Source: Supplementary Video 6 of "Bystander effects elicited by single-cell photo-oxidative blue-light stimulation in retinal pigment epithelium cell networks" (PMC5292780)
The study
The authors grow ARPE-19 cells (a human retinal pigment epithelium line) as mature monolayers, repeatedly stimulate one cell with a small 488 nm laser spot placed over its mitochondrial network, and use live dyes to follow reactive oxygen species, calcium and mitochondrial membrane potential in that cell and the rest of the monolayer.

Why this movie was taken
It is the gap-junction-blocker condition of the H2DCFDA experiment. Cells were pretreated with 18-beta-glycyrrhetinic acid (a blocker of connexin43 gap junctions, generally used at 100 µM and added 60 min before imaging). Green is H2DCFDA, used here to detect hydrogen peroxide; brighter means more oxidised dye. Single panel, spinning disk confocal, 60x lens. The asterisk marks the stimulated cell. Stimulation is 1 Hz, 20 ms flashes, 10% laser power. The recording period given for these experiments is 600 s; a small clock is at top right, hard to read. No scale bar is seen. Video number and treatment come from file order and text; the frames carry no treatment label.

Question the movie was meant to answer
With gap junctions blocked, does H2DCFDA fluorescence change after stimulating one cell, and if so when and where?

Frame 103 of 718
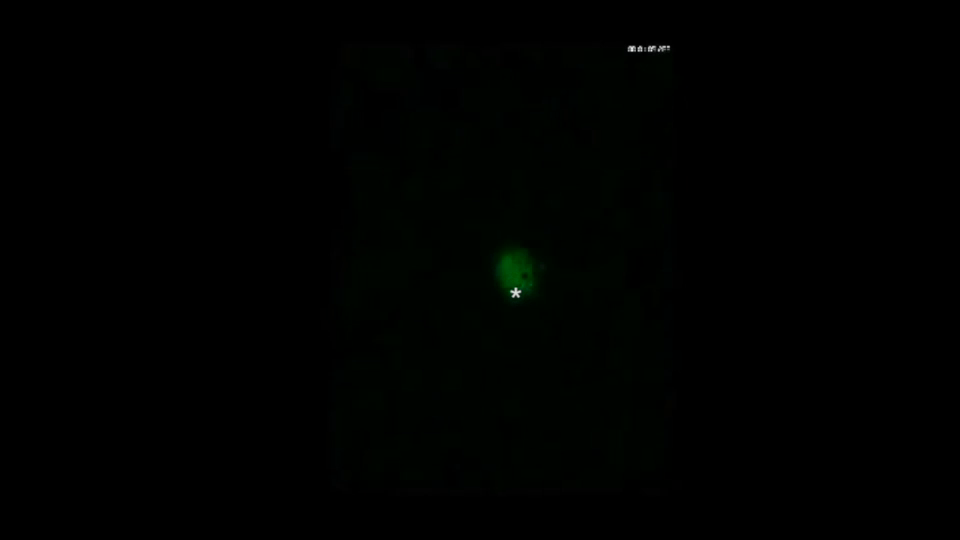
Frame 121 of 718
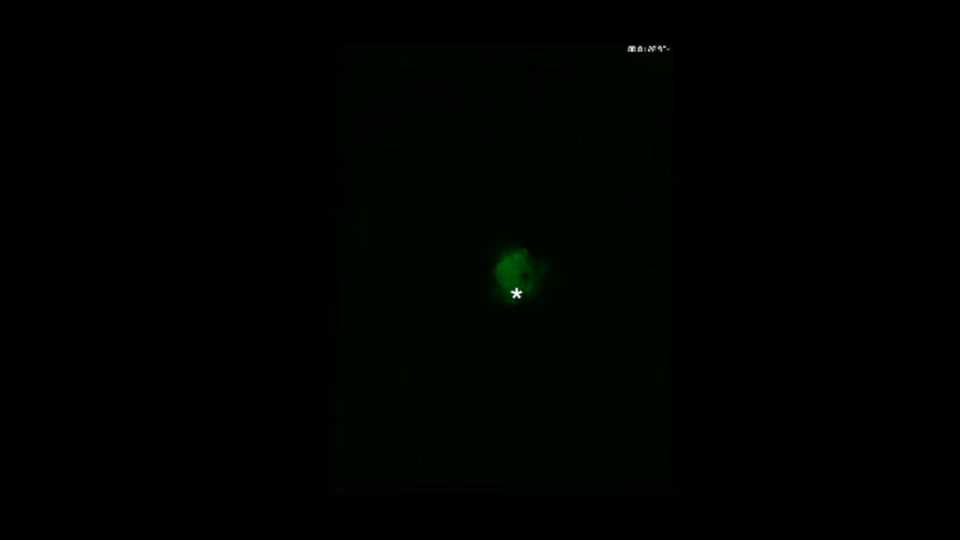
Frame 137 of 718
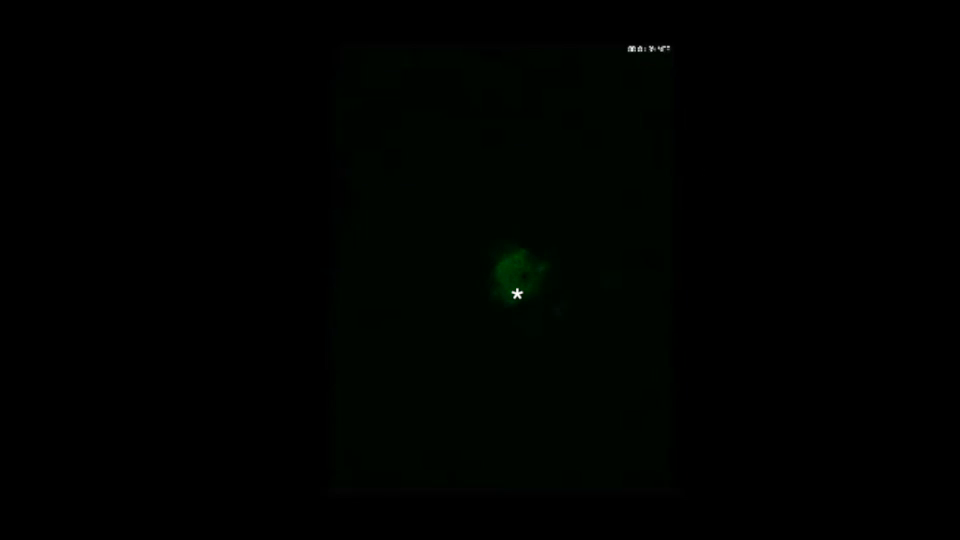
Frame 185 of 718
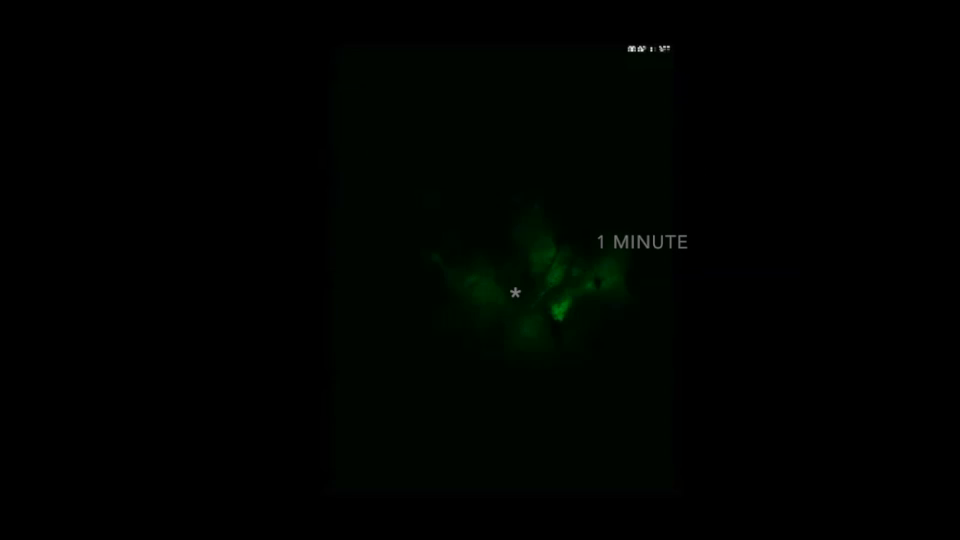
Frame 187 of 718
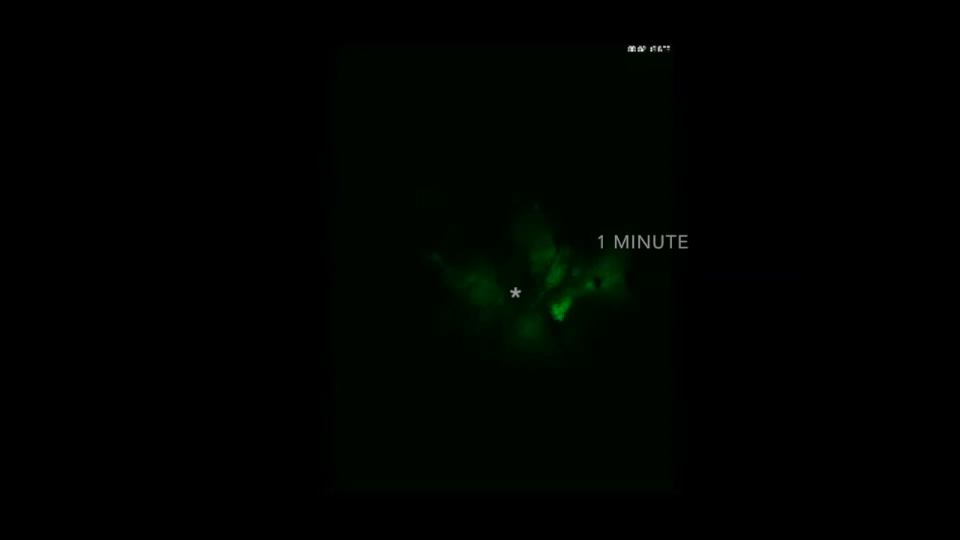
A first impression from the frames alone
Neighbour oxidation starts as the target loses its dye, not when the target flares. The frames show a target-only flare at 101-121. The target then fades (123-164), and the first faint neighbour signals appear during that fade (137-144), accelerating once the target is nearly dark (164-187). H2DCFDA oxidation is essentially irreversible, so the fading means bleaching, export or leak of dye, not recovery. My inference is that neighbours may be triggered by membrane failure or release of contents (ATP, peroxide, peroxidases, free iron, cytochrome c) rather than by the initial photo-oxidative burst. That would explain both the delay and the spread despite the gap-junction blocker. A slow build-up after an early, invisible signal would give similar timing.

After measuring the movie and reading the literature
Neighbours seen during target fade; trigger not shown
In this blocker movie all six measured neighbours become visible only while the laser-hit cell is losing its dye, but half of the neighbours in the matching movies, and most traces in the paper's own plot, start before that loss, so dye loss does not seem to be required to set them off.

What could not be tested comes first. No perturbation, permeability dye or ATP sensor was used on this time scale, so cause is inferred from timing alone. The movies themselves give weak evidence for the blocker condition: only 1 of 9 neighbours in the two blocker recordings is clearly early.

The sequence the first reader described is real. In the main movie the stimulated cell peaks at frame 111, passes 90% at 121 and half at 139. All 6 measured neighbours become visible between 127 and 155. They have their own outlines and brighten as the target darkens. But the file is 8-bit with a compressed dark floor that jumps at frame 121, so weaker, earlier rises are invisible.

Does the order hold elsewhere? Across three companion movies, 4 of 8 neighbours rise before the target loses a tenth of its peak. In the vehicle movie with the same dye it is 1 of 3: this neighbour starts at frame 109, and mirror-image control regions stay at zero through 129, so it is not symmetric halo. The other two appear after the target starts to fall. With CellRox Green in vehicle it is 2 of 2, and with CellRox Green plus blocker 1 of 3, after comparison with distant tiles of the same field. That control removed two apparent early risers, within field drift. Vehicle cells have open gap junctions, and CellRox Green binds DNA, so these are imperfect tests.

The strongest counter-evidence is the paper's own plot. Under blocker, about 5 of 6 primary traces leave baseline before the target's peak near 79 s and steepen as it falls (read by eye). Spill of target light into these regions cannot be excluded. Published surround latencies are seconds.

The target's fade is also ambiguous. It is close to one exponential, with a similar time constant with and without blocker. Repeated bleaching of mobile dye by the stimulating spot would do this; so would leak. Death-dye data start near 12 min.

I therefore keep a narrow claim: prior loss of target dye is not required for neighbour oxidation in 4 of 8 companion neighbours, and probably not here (about 65%). Release from the failing cell as the trigger is about 12%; as an amplifier about 20%. Released ATP after a focal hit and rupture before neighbour oxidation are known in other systems, and early bystander peroxide is published. The source plots both events and does not link them, so little is new.

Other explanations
(a) Target membrane failure or release STARTS neighbour oxidation (reader): about 12%. For: 6 of 6 in the main movie, 2 of 3 in Video 5, Fig. 2a blocker stills. Against: 4 of 8 neighbours elsewhere, Fig. 2b.
(b) Release AMPLIFIES a response already begun: about 20%. For: blocker primaries steepen as the target falls. Against: no visible kink in neighbour curves, a weak negative; Video 5 early neighbour is already at 10.5 at frame 121. Untested.
(c) Why the target fades (separate question): bleaching of mobile dye by the repeated 0.32 um, 38 kW/cm2 488 nm spot (inference from Methods), or leak/efflux. Similar exponential tau in both H2DCFDA movies, 26 and 29 frames, and cell-wide loss fit either. Probenecid was present but DCF crosses membranes and is poorly retained in liver lines. Cannot be separated. TO-PRO3 data start near 12 min.
(d) Pure halo, drift or splice: about 3%. Neighbours have own outlines and rise as the target falls; halo control was run on Video 5 only.

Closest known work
Nearest: the source itself, PMC5292780 (opened): plots both events, does not link them. Left as new: only the proposed link, which its plot disfavours.
PMC6829494 (opened): one B16-F10 cell photosensitised; HyPerRed peaks then falls below baseline in that cell, bystander H2O2 rises within seconds, bimodal. Differs: added photosensitiser, protein sensor, no gap-junction blocker in passages read.
PMC8533914 (passages): hemichannel ATP release drives bystander Ca2+ waves within tens of seconds; regulated release, in vivo.
PMC11947162 (passages): lipid oxidation, rupture and death of donor, then delayed neighbour oxidation; ferroptosis, contact and iron dependent.
PMC8147027 (passages): DCF poorly retained, crosses membranes.
PMC4496347 (search abstract only): NO, Ca2+ and gap-junction bystander signals.

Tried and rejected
+1 onsets at frame 121 in the main movie (coded background jump). Exponential versus power fits (do not fix onset). Target loss map, frames 135-139 over 115-119 (cell-wide loss, asterisk hides the spot surroundings; not decisive between bleach and leak). Raw +3 onsets in Video 8 for the right nucleus (87) and upper-left nucleus (127) dropped: values 3.01 and 3.09 lie within far-tile 95th percentiles 3.30 and 3.99. Exact seconds from the clock. Video 9.

